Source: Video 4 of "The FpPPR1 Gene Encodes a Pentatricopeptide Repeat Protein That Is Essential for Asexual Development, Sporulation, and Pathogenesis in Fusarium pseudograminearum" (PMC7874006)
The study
The authors delete FpPPR1, which encodes a pentatricopeptide repeat protein, in this wheat-infecting fungus, put a tagged copy back, and examine growth, spores, infection, gene expression and where the protein sits in the cell.

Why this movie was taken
It appears to belong to the protein localization experiment. The strain is the deletion mutant carrying FpPpr1 fused at its C-terminus to GFP, driven by its native promoter. Green is FpPpr1-GFP; red is MitoTracker Red CMXRos, a dye for mitochondria (200 nM, 10 min at 37°C); yellow is where green and red overlap. Conidia (asexual spores) were grown in CMC liquid medium, washed, stained and imaged in PBS on a Nikon inverted fluorescence microscope. One panel, merged channels, apparently one conidium; 10 frames. Scale bar 5 µm. The file has no descriptive caption and no clock, so it is unsure whether the frames are successive times or focal planes, and the interval is unknown.

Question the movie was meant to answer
Where in the cell is the green signal, and how does it relate to the red signal?

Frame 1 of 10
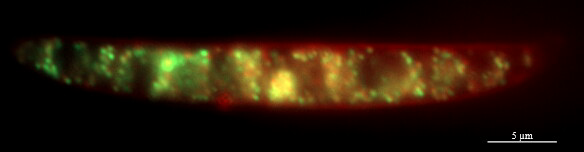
The system is a macroconidium of *F. pseudograminearum*, a curved, tapered spore normally divided by septa into several cells, each carrying its own nucleus, mitochondria, vacuoles and stored lipid. In other organisms, pentatricopeptide repeat proteins are mostly organellar: they bind mitochondrial or plastid RNA and support its processing, stability or translation [PMC7430664]. If FpPpr1 works this way, its GFP fusion should sit in the compartments that take up MitoTracker, a cationic dye drawn in by the inner-membrane potential.

In this spore, FpPpr1-GFP is concentrated in many submicron dots along the cell edges and in bands across the spore, with weaker diffuse signal between them. The dots surround dark, rounded areas, probably vacuoles or lipid bodies that push the cytoplasm aside. MitoTracker marks the same bands, many of the same dots and one large body about 2 µm across. Toward one tip its dots are fainter relative to GFP but still lie on the GFP dots, so the balance of the two signals varies more than their position; dye uptake or potential may differ between cells. MitoTracker also outlines the spore, probably partly as nonspecific membrane or surface staining. The pattern fits mitochondrial residence, but the large body could be a mitochondrial cluster or an autofluorescent deposit, and widefield blur can exaggerate overlap.

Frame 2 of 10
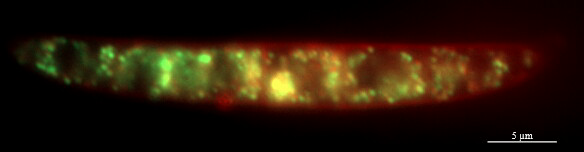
FpPpr1-GFP stays in the same kind of compartment, discrete bodies in the cytoplasm around dark, probably vacuolar or lipid-filled spaces, but the bodies in view are arranged differently. In the GFP-rich part of the spore, the single bright body is replaced by two bodies lined up across the cell. Nearby, a pair of small dots at the cell edge gives way to one larger, brighter oval. Dots also trace the rim of a large dark space toward the other end more clearly.

MitoTracker lines up in the same column as the two bodies and is strongest in the lower one, so the dye-labelled material changes arrangement together with the protein. That is what mitochondria carrying FpPpr1-GFP would do. The spore outline and the MitoTracker spot at its surface stay in place, so the spore itself did not drift. Mitochondria may have moved or clustered, but a focal step through a fixed set of organelles would look the same, so I would not call this fusion or division. The large double-labelled body persists.

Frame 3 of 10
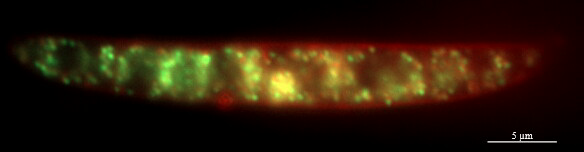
FpPpr1-GFP remains in discrete bodies packed into the cytoplasm between dark spaces, but the bodies look more like groups of small units than before. In the GFP-rich region, the upper of the two aligned bodies gives way to a slanted, elongated one reaching toward a dot near the cell edge, while the lower one persists. The neighbouring bright oval shrinks and now caps a fainter band of GFP across the spore, probably a cytoplasmic bridge between vacuoles or cytoplasm beside a septum.

MitoTracker again follows this layout, with an upper and a lower spot in the column and a matching band beneath the oval. GFP still outshines the dye toward this end, which could reflect weak dye uptake or simply how each channel is displayed; it does not require a separate, non-mitochondrial pool. The large double-labelled body breaks up into a mottled patch, which favours a cluster of mitochondria over a single autofluorescent deposit, without proving it. The spore outline and most edge dots hold their places, so the change is local: organelles jostling, or a new focal plane through the same clusters.

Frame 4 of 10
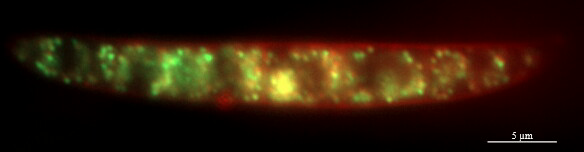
FpPpr1-GFP now traces a bent, chain-like path in the GFP-rich region: the stout lower body has given way to a thinner strand that bends toward the opposite cell edge and meets a brighter dot there, while the slanted body above it becomes a wider cluster. A strand like this could be a tubular mitochondrion or a row of small ones threaded through cytoplasm beside a vacuole. MitoTracker follows the same lower bend and also marks a spot in the cluster above, so the path is dye-labelled along much of its length, as expected if these are mitochondria.

The large double-labelled body looks compact and smooth again, but its brightest part is at the display limit in both channels, which would hide any lumps; a cluster and an autofluorescent deposit both remain possible. Toward the other end, dots still ring a rounded space, consistent with organelles pressed around a vacuole or lipid body. With the spore outline fixed, organelle movement and a focal step both still fit.

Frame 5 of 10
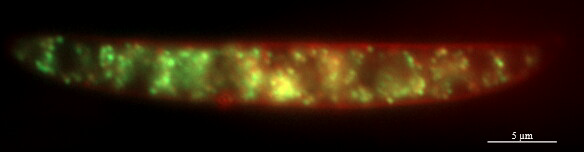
FpPpr1-GFP stays in the same cytoplasmic bridge, but the chain now looks more like separate bodies than one strand: a bright dot near the upper edge, a stout body below it and a smaller dot set apart near the opposite edge, joined by fainter signal. That weakens my tubular-mitochondrion reading and favours a row of small mitochondria. In the related *F. graminearum*, hyphal mitochondria are indeed punctate or short rods [PMC11355928].

MitoTracker forms a column through the stout body and a patch around the upper dot, so the overlap in this bridge persists while the arrangement changes. The fit is not exact, and moving organelles would shift the two signals slightly apart if the channels were captured one after the other. The large double-labelled body turns lumpy again, with smaller GFP-rich units at its margin, which tips the balance toward a cluster. The dark spaces keep their places, consistent with vacuoles or lipid bodies confining the organelles to the cytoplasm between them. Small shifts within those bridges fit local jostling, but a focal step remains possible.

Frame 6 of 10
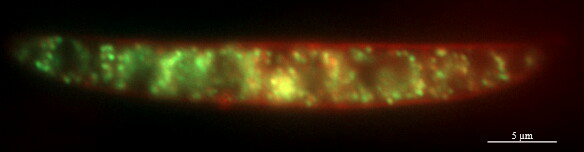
FpPpr1-GFP again forms a nearly continuous path across the cytoplasmic bridge: the separate bodies give way to a strand that slants from near the upper edge, bends, and runs down to the small dot near the opposite edge, which persists. This reopens the tubular-mitochondrion reading I had weakened, although closely packed small mitochondria would blur into the same shape. MitoTracker traces the slant, the bend and the middle of this strand and is weaker at the lower dot. Two labels bending together through the same narrow path is good evidence that FpPpr1-GFP here sits in or against dye-labelled mitochondria.

Nearer the GFP-rich tip, a tight group of dots now resolves into short rows across the spore, perhaps organelles lined up beside a septum or between vacuoles. The large double-labelled body is more compact again, so its lumpiness does not settle whether it is a cluster. The spore and its dark spaces stay put; mobile mitochondria or a focal step through bent organelles could explain these local rearrangements.

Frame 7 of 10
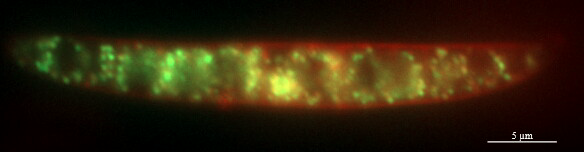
FpPpr1-GFP in the cytoplasmic bridge is again in separate bodies. The bent strand gives way to an oval and a rounder body stacked across the cell, a dot near the upper edge, and the faint dot near the opposite edge, which persists. This repeated switching between beads and strand fits small organelles jostling between vacuoles, sometimes packed or smeared by motion into an apparent tubule, better than one stable tubular mitochondrion. It does not show fission.

MitoTracker has a clear body at the rounder GFP body and patchier signal around the oval and below, so the two labels still share the column but match less closely than in the strand. If the channels were captured in turn, moving mitochondria would separate the signals this way; weak dye uptake or some non-mitochondrial protein remain possible. The large double-labelled body persists, as do the spore outline and dark spaces. That steadiness leans me toward a time series, though closely spaced focal planes are not excluded.

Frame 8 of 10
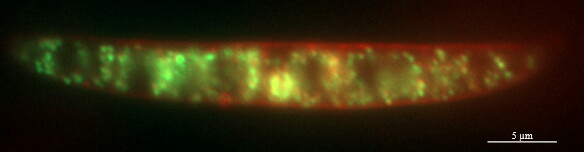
FpPpr1-GFP spreads through more of the cytoplasmic bridge: the two stacked bodies give way to a broad patch with a bright core and a smaller body below it, leading to the persistent dot near the opposite edge. A larger, rounder body now sits near the upper edge where there was a small dot. Packed mitochondria, some out of focus, could merge into such a patch, so the haze need not be cytosolic protein. MitoTracker covers the same patch, its core and the lower body, but is weaker and slightly displaced at the round body, which could be an organelle that moved between exposures or one with little dye.

The large double-labelled body now shows two lobes side by side in GFP, again compatible with clustered organelles but not evidence of division. The neighbouring dark spaces stay put, still confining the labelled bodies to the cytoplasm between them. The MitoTracker spot at the spore surface looks smaller and crisper in nearly the same place, while the spore outline stays as sharp as before. A small focus change is possible, but so is a change in the spot itself, so this says little against a time series.

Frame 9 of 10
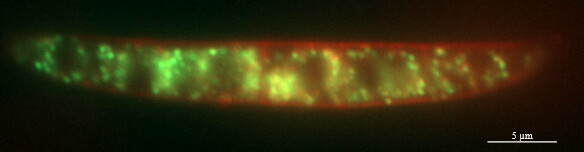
FpPpr1-GFP in the cytoplasmic bridge draws into a connected, branched chain. The large round body near the upper edge gives way to a smaller, elongated one closer to the edge, joined by a slanting arm to the bright core, while the dot near the opposite edge persists. Mitochondria packed between vacuoles could link up this way by contact or overlap; I cannot call it fusion. Beside the bridge, a diffuse GFP streak becomes a compact body, and MitoTracker condenses into a body at the same place. The two labels gathering together points to a dye-labelled organelle moving or coming into focus.

Nearer mid-spore, a double-labelled band beside a dark space becomes a more continuous bent line, the sort of overlap expected if FpPpr1 is mitochondrial. The large double-labelled body loses its two lobes and turns into a hazy, granular patch, so those lobes were not stable units. The MitoTracker spot at the surface flattens, but the spore outline keeps its sharpness, so a general loss of focus is unlikely to explain the rearrangements inside.

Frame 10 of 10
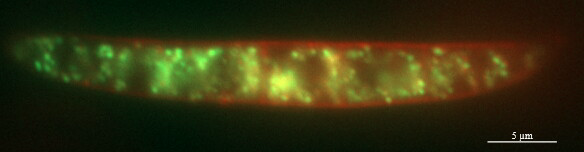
FpPpr1-GFP stays in the cytoplasmic bridge, but its branched chain comes apart: the slanting arm to the bright core is interrupted, the core softens into a column, and a separate small dot appears beside the elongated body at the upper edge. Such loose links fit neighbouring organelles in brief contact or overlap better than a fused network. The compact body beside the bridge becomes a larger wedge reaching toward an edge dot, and MitoTracker takes the same wedge shape, so the two labels change together here too.

The large double-labelled body is compact again, and the mid-spore bent line keeps both signals. Throughout the movie, GFP in a frame resembles MitoTracker from that frame and the one before it more than MitoTracker from the next. This is what mobile organelles would give if the GFP exposure falls between two MitoTracker exposures, so successive times fit better than one focal sweep. Overall, FpPpr1-GFP is mainly in cytoplasmic bodies that MitoTracker also marks, including those where GFP is the stronger signal. That supports mitochondrial residence for much of the protein, without excluding some elsewhere.

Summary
This macroconidium keeps FpPpr1-GFP in discrete bodies within thin cytoplasm around dark spaces, probably vacuoles or lipid bodies. PPR proteins in other organisms are mostly organellar and act on organellar RNA [PMC7430664]; this movie shows location only. No clock is given, so times are frame numbers. In frame 1, dots line the spore edge and form bands across it, and one body is about 2 µm across; MitoTracker marks the same structures. From frames 2 to 10, bodies in one GFP-rich bridge rearrange: separate bodies in frames 2, 3, 5 and 7, a bent strand in frames 4 and 6, a patch in frame 8, a branched chain in frame 9 that loosens in frame 10. MitoTracker follows most of these rearrangements. The large body alternates between compact and lumpy, though clipped brightness hides part of its texture. The spore outline and dark spaces hold still. MitoTracker falls steadily relative to GFP from frame 1 to 10 while background rises, first in MitoTracker and from frame 6 in GFP. This probably reflects bleaching with each channel rescaled, not lost membrane potential. Organelle jostling over successive times fits best: GFP resembles MitoTracker of the same or previous frame (correlation about 0.57) more than of the next (0.47), as expected if moving organelles are imaged in one channel and then the other. The same asymmetry appears in two sibling movies with moving organelles and is absent from one in which they stay still. Focal planes are not strictly excluded.

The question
FpPpr1-GFP is cytoplasmic and mostly punctate, with diffuse signal between the dots. Viewed separately, the channels share much of their fine structure all along the spore: local correlation is about 0.7 at the GFP-rich tip, 0.5–0.75 in the GFP-rich bridge, 0.45–0.7 mid-spore and 0.3–0.6 toward the other end, and a small sideways shift largely removes the match. The apparent poor overlap in the bridge and tip is mostly a difference in signal balance, not in place. This supports mitochondrial residence for much of the protein, but does not show that all of it is there. Exposures taken in turn, a constant offset of 0.1–0.2 µm between channels, widefield blur, clipping, display rescaling and possible bleed-through limit the reading; MitoTracker can also stain other membranes [PMC10917768]. Single-label controls and optical sections would be needed.

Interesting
1. The balance of MitoTracker to GFP differs along the spore. It rises by about half over roughly 2 µm between the GFP-rich bridge and the neighbouring dark space, in early and late frames alike, and is lower in dots near the GFP-rich tip (about 0.4) than in most of the other half (0.55–0.7). Neighbouring cells could differ in potential, dye entry or FpPpr1 level. Confidence is moderate that the difference is there, low about its cause, because background haze also varies along the spore. Test: rotate the spore, flat-field the channels, stain septa with calcofluor white and use a second potential dye.

2. The large double-labelled body persists in all frames, but its internal texture changes from frame to frame. That favours a cluster of mitochondria over a fixed autofluorescent deposit, with moderate confidence because GFP is partly clipped there. Test: image unstained wild-type spores, then use confocal or correlative electron microscopy.

3. FpPpr1-GFP bodies switch between beads and strands while dark spaces stay put, and MitoTracker largely follows. Small mitochondria probably jostle in confined cytoplasm; mitochondria in *F. graminearum* hyphae are punctate or short rods [PMC11355928]. Confidence is high that arrangements differ, moderate that organelles move. Test: timed confocal stacks with a matrix marker, with and without actin or microtubule inhibitors, and a vacuole or lipid dye.

